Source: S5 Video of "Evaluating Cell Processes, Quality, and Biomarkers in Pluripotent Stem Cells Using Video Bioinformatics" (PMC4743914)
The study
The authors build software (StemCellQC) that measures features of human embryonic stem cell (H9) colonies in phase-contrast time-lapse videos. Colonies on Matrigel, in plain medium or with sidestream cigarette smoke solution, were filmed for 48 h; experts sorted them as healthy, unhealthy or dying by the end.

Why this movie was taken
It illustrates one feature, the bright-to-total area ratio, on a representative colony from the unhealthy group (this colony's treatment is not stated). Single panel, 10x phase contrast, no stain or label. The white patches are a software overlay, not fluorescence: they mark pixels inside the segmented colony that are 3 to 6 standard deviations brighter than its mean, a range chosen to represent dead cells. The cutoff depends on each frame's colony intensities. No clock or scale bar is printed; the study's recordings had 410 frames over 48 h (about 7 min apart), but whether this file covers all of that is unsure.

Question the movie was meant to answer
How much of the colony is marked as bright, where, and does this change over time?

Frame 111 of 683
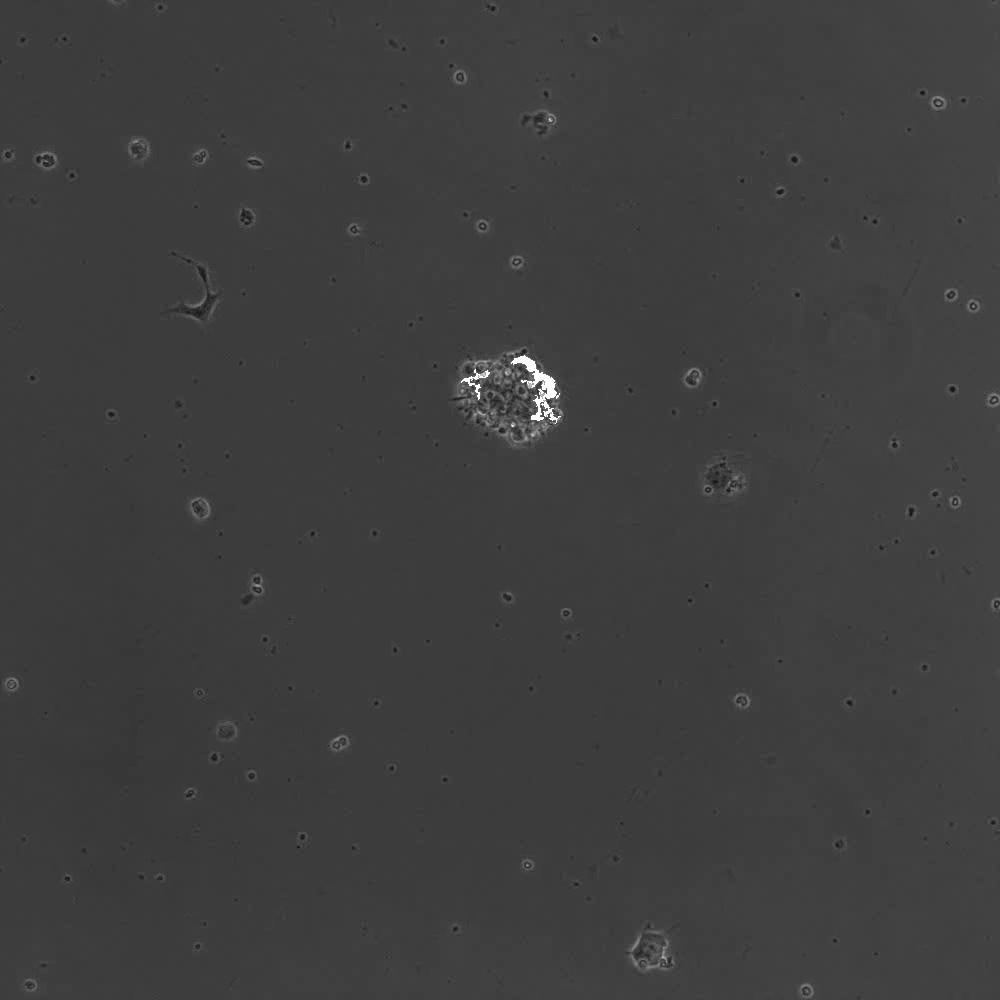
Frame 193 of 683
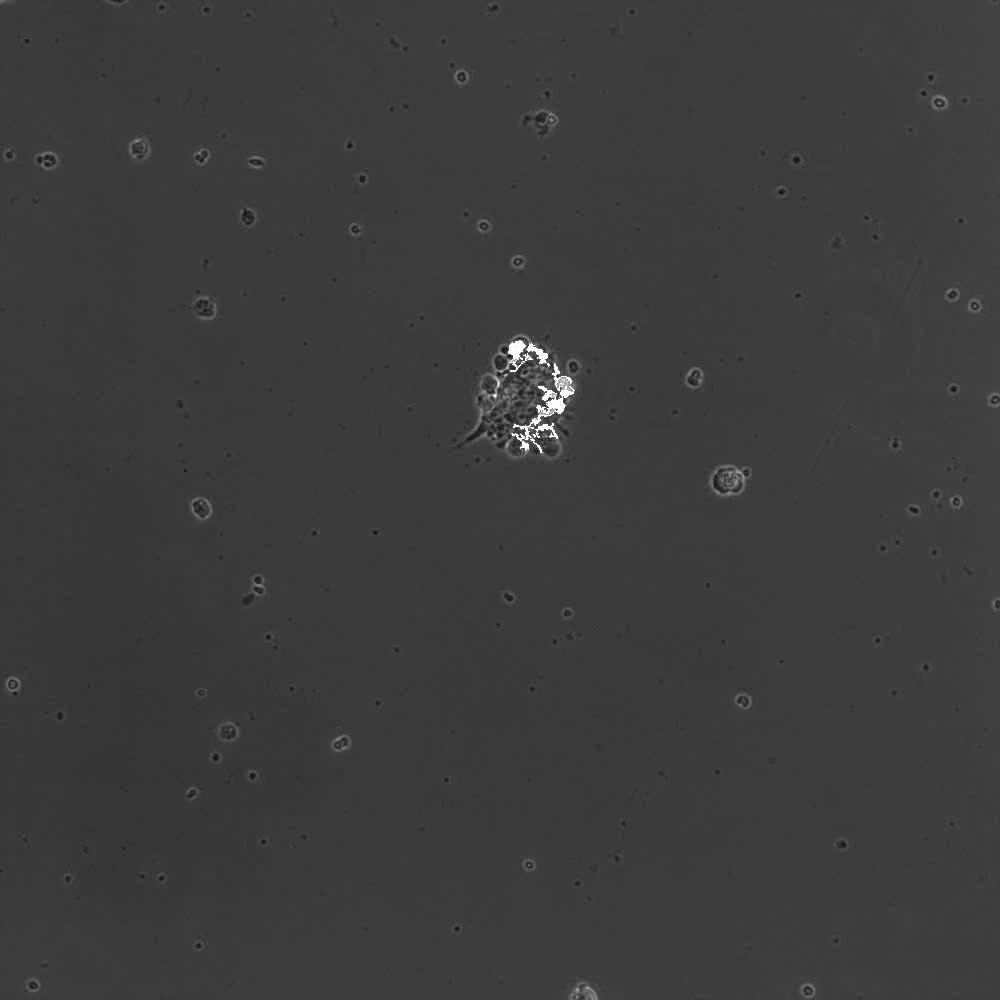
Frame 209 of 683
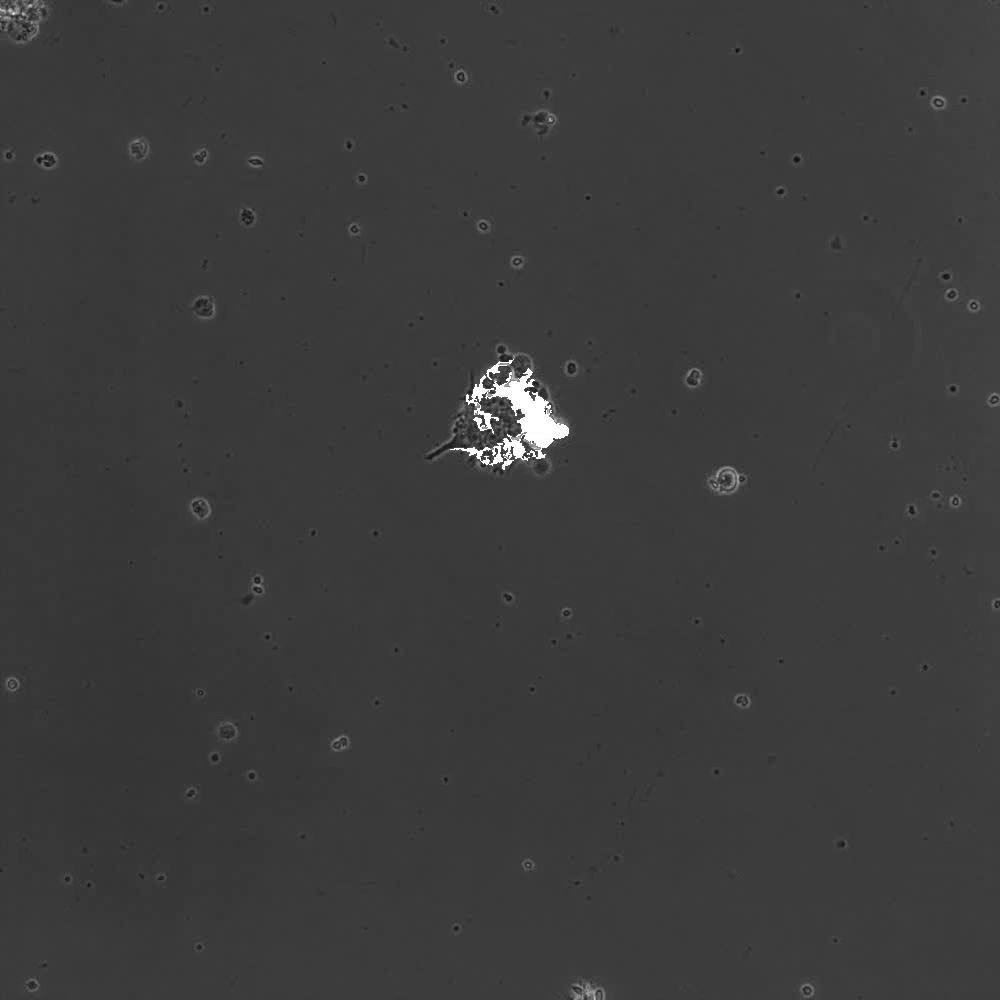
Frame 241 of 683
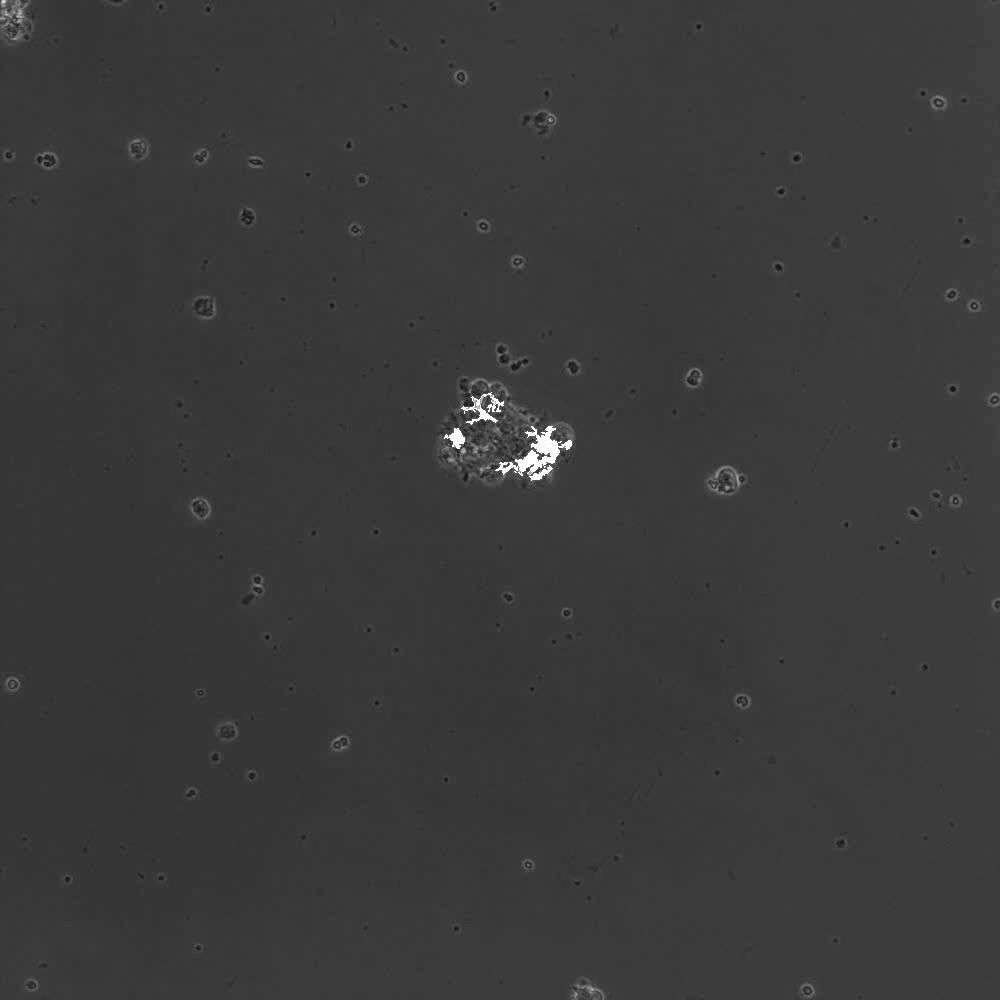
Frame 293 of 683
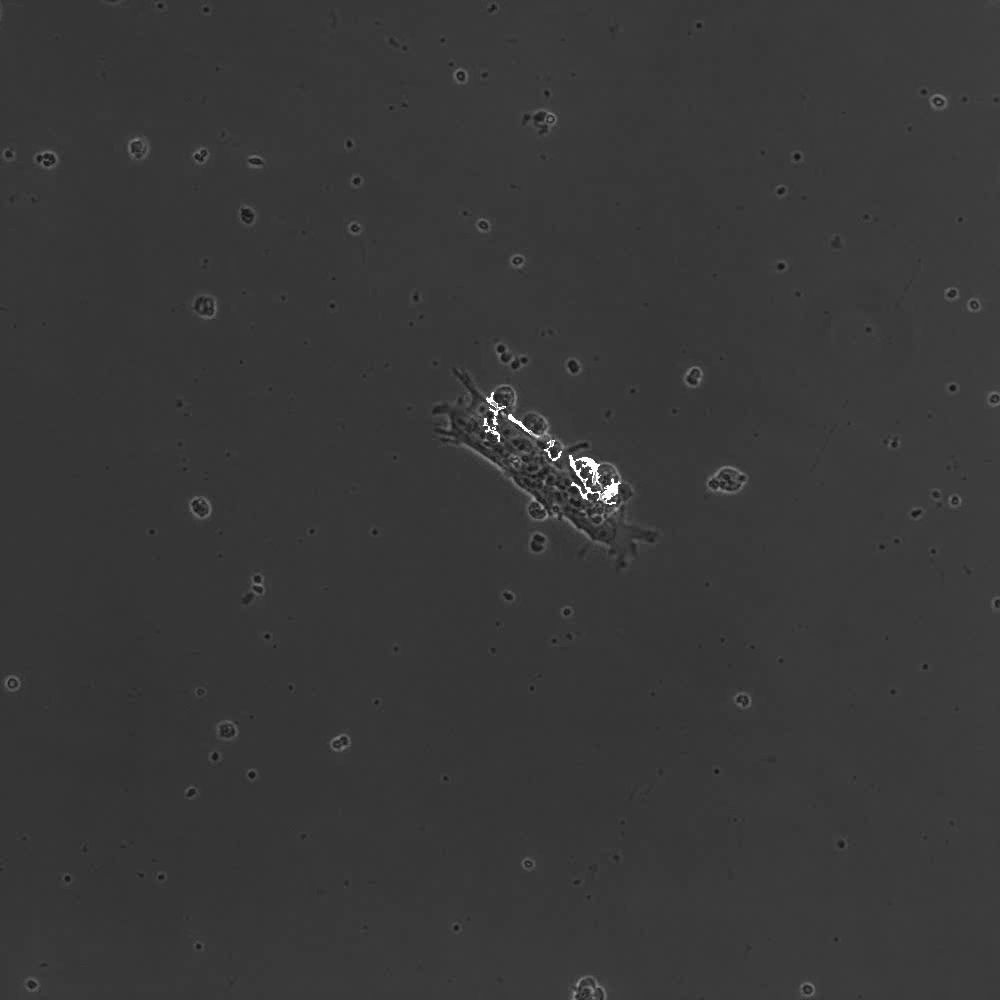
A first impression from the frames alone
The marked fraction exceeds what a 3-SD cutoff on the colony's own pixels can allow. Frames: marks cover roughly a fifth of my hand outline at times in 39-137 and just under a third at 209 and 577. Established statistics: for any distribution, at most 1/(1+9), or 10%, of pixels can lie 3 or more SD above the mean of that same pixel set (Cantelli's bound). Inference: the overlay cannot be a plain 3-6 SD cut computed over the same colony pixels I outlined. The mean or SD may come from other pixels, the mask may be much larger or wrong, or gaps may be filled or dilated afterwards. A true self-normalised cut would also hide widespread death, because many bright cells raise both mean and SD. This goes beyond the notes' suspicion of a shifting cutoff and affects how the feature reports death.

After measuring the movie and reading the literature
"Dead cell" marks break the software's stated rule
In one stem cell colony movie, the white "dead cell" marks cover more than 10% of the colony in at least 71 of 342 frames checked, which the published brightness rule cannot mathematically give, so the marks were made some other way that the movie alone does not reveal.

What cannot be tested comes first: the program's code, the raw frames and a death stain for this colony are not available. What made the marks, and whether the marked cells were dead, stay open.

The movie follows one human embryonic stem cell colony that contracts, sheds round bodies, then re-spreads and grows. White marks are meant to show dead cells, defined in the Methods as pixels 3 to 6 SD above the colony's own mean. In any set of values, no more than 10% can lie 3 SD above that set's own mean.

The first reader's observation holds. Marks exceed 10% of the colony in 147 of 342 sampled frames with one outline and 145 with an outline built like the paper's. Under the strictest combination, including the colony's convex hull, 71 of 342 still do, 65 of them among the 106 frames sampled in 39-250. Frames 209 and 577 reach about a third. The remaining frames are compatible with the rule, but one definition should hold in all.

The marks also have a minimum size: 1,905 of 1,927 components are at least 75 pixels. Raw brightness cuts in three overlay-free movies give mostly tiny patches. Small patches were evidently removed, which lowers the ratio and so cannot cause the excess. The supplementary table offers a clue: it says the feature uses Otsu's method, contradicting the Methods. A second region-based segmentation is my leading inference, near 55%. Against it, plain Otsu would mark about a third of frame 23, which is bare. Dilation and filling after a 3 SD cut is not excluded, and my brightness test between neighbouring frames was weakened by its own control.

The excess reaches beyond this colony in print: Fig 4I plots means above 0.10 for 2 of 3 groups. None of the other three movies opened has the overlay, so repetition in video is untestable. True 3-6 SD cuts there stay below 5%. That fits the reader's point that self-normalising limits how much death can show, but does not prove it.

For biology, the ratio jumps as the colony contracts, and the authors say all groups rose then. Its later fall mostly reflects growth: marked pixels show no steady decline while area nearly triples. Lasting dead material is therefore possible. One-frame jumps such as 16%, 34%, 13% at frames 575-579 are too brief for death.

Verdict: description and output disagree, partly visible in the paper's own figures but unremarked in what I read. It is a methods artefact, not new biology, and does not show that the feature classifies colonies badly.

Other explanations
1. Outline error by the first reader: rejected; four outline definitions all exceed 10% in 71-147 of 342 frames. About 2%.
2. The program's mask is far larger than the colony: frames 209 and 577 would need about 3.4 times my area. Figs 1A-C, 4F-H and S3 Video show tight outlines. S3 Fig finds normalised area close to manual, but over-segments dying colonies by debris. About 5%; possible in single frames. It would still make the plotted area wrong.
3. 3-6 SD cut, then dilation, closing or filling: not excluded, about 25% (overlaps the inferred cause). 5x5 dilation plus filling reached at most 0.106 in S4, 0.149 in S6 and 0.366 in S3 (outline contamination). Closing, or one-step dilation, with the size filter reached at most 0.012 in S4 and S6.
4. Mean and SD from background or whole frame: about 10-15%. On frame 23 a background 3-6 SD band would mark 22% and a whole-frame 3 SD cut 46%, but it is unmarked. One frame only.
5. Compression or cutoff choice: moves the count from 147 to 103 (tight) or 106 to 71 (hull) but does not remove the excess. Under 3%.
6. Real increase in dead cells: cannot break the limit, and cannot explain 0.16-0.34-0.13 over frames 575-579. Real bright rounded cells probably feed the marks.

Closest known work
Nearest opened: PMC4743914 (source, passages and figures): same feature, prints values over the limit and two conflicting definitions, does not remark on either. PMC3106880 (opened): in heart-scar MRI, mean + n SD cutoffs are "sensitive both to the choice of the ROI and the nSD multiplier"; same known weakness, different tissue, no limit-based check.
Not opened (search results only): PMC3559509, PMC5032106 (scar threshold comparisons); PMC6599268 (label-free segmentation review).
Left as new: only the count-based proof that this overlay, and 2 of 3 plotted group means, break the stated rule, and the 75 px gap. Six searches found no re-examination of StemCellQC.

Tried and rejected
Measurements that went against my reading:
- 195 of 342 frames stay at or below 10% in the tight outline.
- A stricter mark cutoff of 240 lowers the count to 103 (tight) and 71 (hull), and blurs the 75 px gap.
- My earlier idea that marks fade as the colony re-spreads is narrowed: marked pixels average 1,373, 1,606, 1,150, 1,273 and 1,581 in successive windows from frame 39, with no steady fall, while area rises from 8,040 to 22,722. The falling ratio is mostly a growing denominator (Spearman of area and ratio -0.60, frames not independent). Lasting or accumulating dead material is thus not excluded.
- Neighbour-frame test: newly marked pixels looked nearly ordinary (0.7-7% at least 3 SD above the unmarked mean; 30-50% below it in 9 pairs), but a synthetic plain cut in S4 and S6 also gave weak persistence (AUC 0.69-0.80; 22-32% below the mean). Motion makes it inconclusive.
- Brightness in frame 23 under marks from frames 19-27 averaged only 0.8-1.6 SD; also weakened by motion.
- Hole counts do not separate overlay from raw cuts well (2.3 against 3.3-9.9 per 1000 px).
- Plain Otsu fails on frame 23.
Discarded: a check (no output); a check's printed fractions (clipped intensities), its areas kept. No identical sampled neighbours found.

